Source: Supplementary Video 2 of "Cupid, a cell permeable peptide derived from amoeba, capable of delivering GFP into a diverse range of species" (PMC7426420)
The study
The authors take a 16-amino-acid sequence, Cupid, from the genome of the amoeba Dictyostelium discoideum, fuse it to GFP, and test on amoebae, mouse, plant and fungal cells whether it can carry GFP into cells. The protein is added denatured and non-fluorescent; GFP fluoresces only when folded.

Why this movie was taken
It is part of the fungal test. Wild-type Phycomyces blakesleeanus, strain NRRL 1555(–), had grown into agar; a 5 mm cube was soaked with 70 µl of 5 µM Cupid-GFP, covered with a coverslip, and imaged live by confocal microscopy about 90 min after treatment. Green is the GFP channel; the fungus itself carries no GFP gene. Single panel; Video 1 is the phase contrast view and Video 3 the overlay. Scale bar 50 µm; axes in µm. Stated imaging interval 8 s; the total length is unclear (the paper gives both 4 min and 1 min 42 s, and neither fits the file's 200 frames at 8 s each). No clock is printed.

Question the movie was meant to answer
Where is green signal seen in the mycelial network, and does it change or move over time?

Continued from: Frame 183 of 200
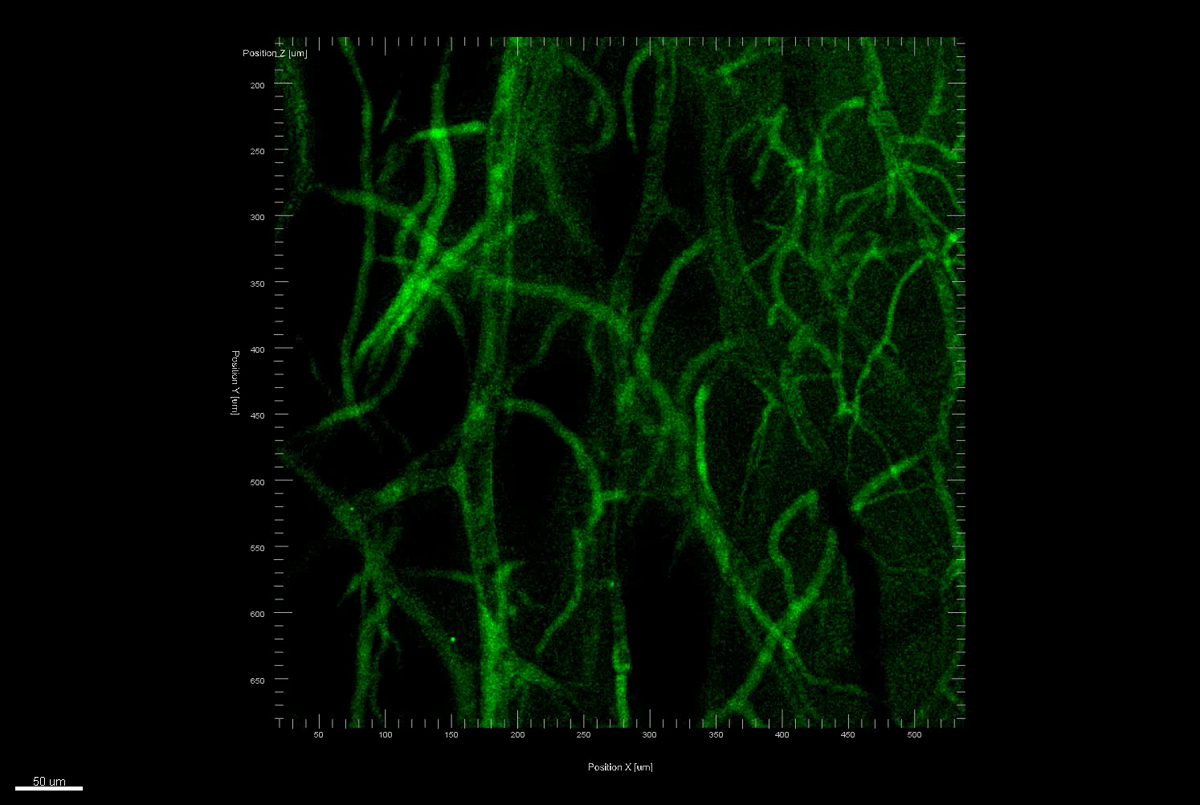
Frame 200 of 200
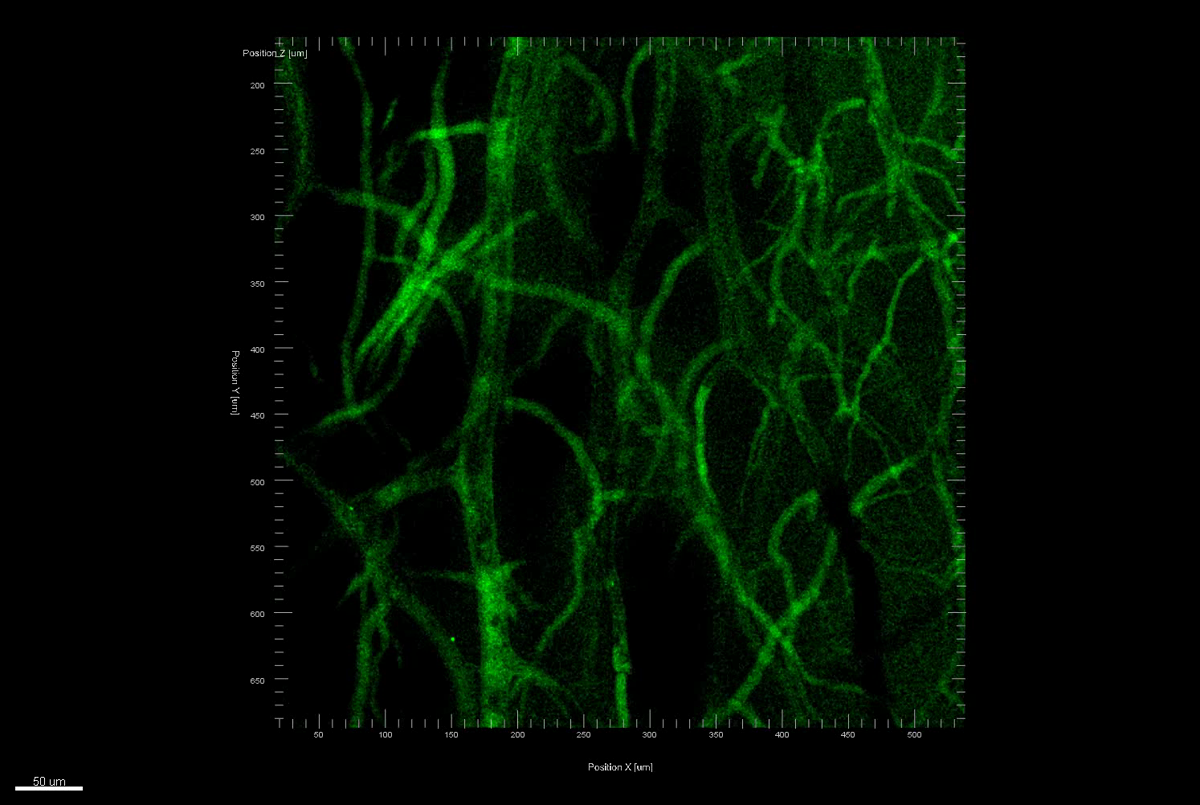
The central trunk streams the same way to the end of the movie, and a second segment of clear, fluorescent fluid now fills the trunk beside the lower branch cluster. Its front advances about 30 µm, near 2 µm per frame, and small dark granular bodies travel within it. The cluster's short side branches show no clear response, apart from a slight brightening of the stubs that touch the trunk, which glow from the trunk could explain. The earlier compact band moves past the arched branch, fading but still traceable, and bright fluid also advances high up the trunk.

Across the movie, fluorescence in the trunk lies largely in the fluid around dense granular bodies and is redistributed by a sustained main stream with granules moving against it. A thick neighbouring hypha also streams slowly. Other hyphae lose about a quarter of their signal, most simply by bleaching, so uptake itself is not seen. Moving signal argues against a wall coat, but it cannot distinguish Cupid-GFP from autofluorescent fluid without an untreated control.

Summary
The *Phycomyces* mycelium is a network of walled, largely coenocytic tubes, in which streaming can carry nuclei, organelles and solutes over long distances. About 90 minutes after treatment most hyphae are already fluorescent, so loading or binding largely precedes the movie. The companion phase-contrast view shows that the central trunk's bright stretches are clear fluid, probably cytosol, and its dark pockets dense granular bodies. Both stream steadily one way, from the lower branch cluster past the side-branch junction and arched branch. A clear plug passes the cluster by frame 108, is squeezed to a short band at the junction by frame 133 as granular bodies close on it, and moves on by frame 158. By frame 200 another clear segment fills the trunk at the cluster. Pace depends on place: about 2 µm per frame in the lower and upper trunk, about 1 at the junction, with little change over time. Small granules move the opposite way at nearly 3 µm per frame throughout. The conflicting timings put 1 µm per frame anywhere from 0.1 to 2 µm/s, and the movie at roughly 1.7 to 27 minutes. Pressure may help the main stream, but one pressure gradient would not drive both directions, so motors probably contribute.

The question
Partly answered. Signal appears in most trunks and fine branches, with fainter haze in the surroundings; one wide, granule-packed hypha is darker than the agar beside it. In the central trunk signal lies largely inside, in the fluid around the granular bodies, because bright and dark segments travel through stationary walls (frames 38, 108, 158 and 200). It changes by redistribution there, and more slowly, about 0.3 µm per frame, in a thick hypha to one side. There is no network-wide gain: outside the trunk, hyphae lose about a quarter of their signal, smoothly, as bleaching would produce, though slow focus drift may add to it. Entry is not seen, and without untreated and GFP-only controls the signal cannot be assigned to Cupid-GFP rather than autofluorescence. Dense bodies may exclude the protein or block its light.

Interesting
First, granular bodies that start separate are packed into one long column as the stream slows toward the junction (frames 62, 133, 183). I am confident of the packing and the slower pace, less of the cause. Their make-up is unknown: organelles, lipid or nuclei are candidates. Nuclear, lipid and vacuole dyes with a reliable clock would test it.

Second, opposed traffic shares one tube. In an oomycete's hyphae, nuclei either drift with the cytoplasm or move actively along microtubules (PMC6775453); a similar division of labour is possible here. Confidence in the two directions is high, in motors moderate. Cytoskeletal inhibitors set against osmotic shifts would separate them.

Third, many of the brightest hyphae hold few granules and show no streaming, and the arched branch stays isolated from bright fluid passing its mouth; whether a cross-wall closes it is not resolved. Emptied, sealed or injured hyphae may load more readily, which would weaken the case for entry into living cytoplasm. Confidence is low, since depth also differs. A viability dye and wall stain would test it.

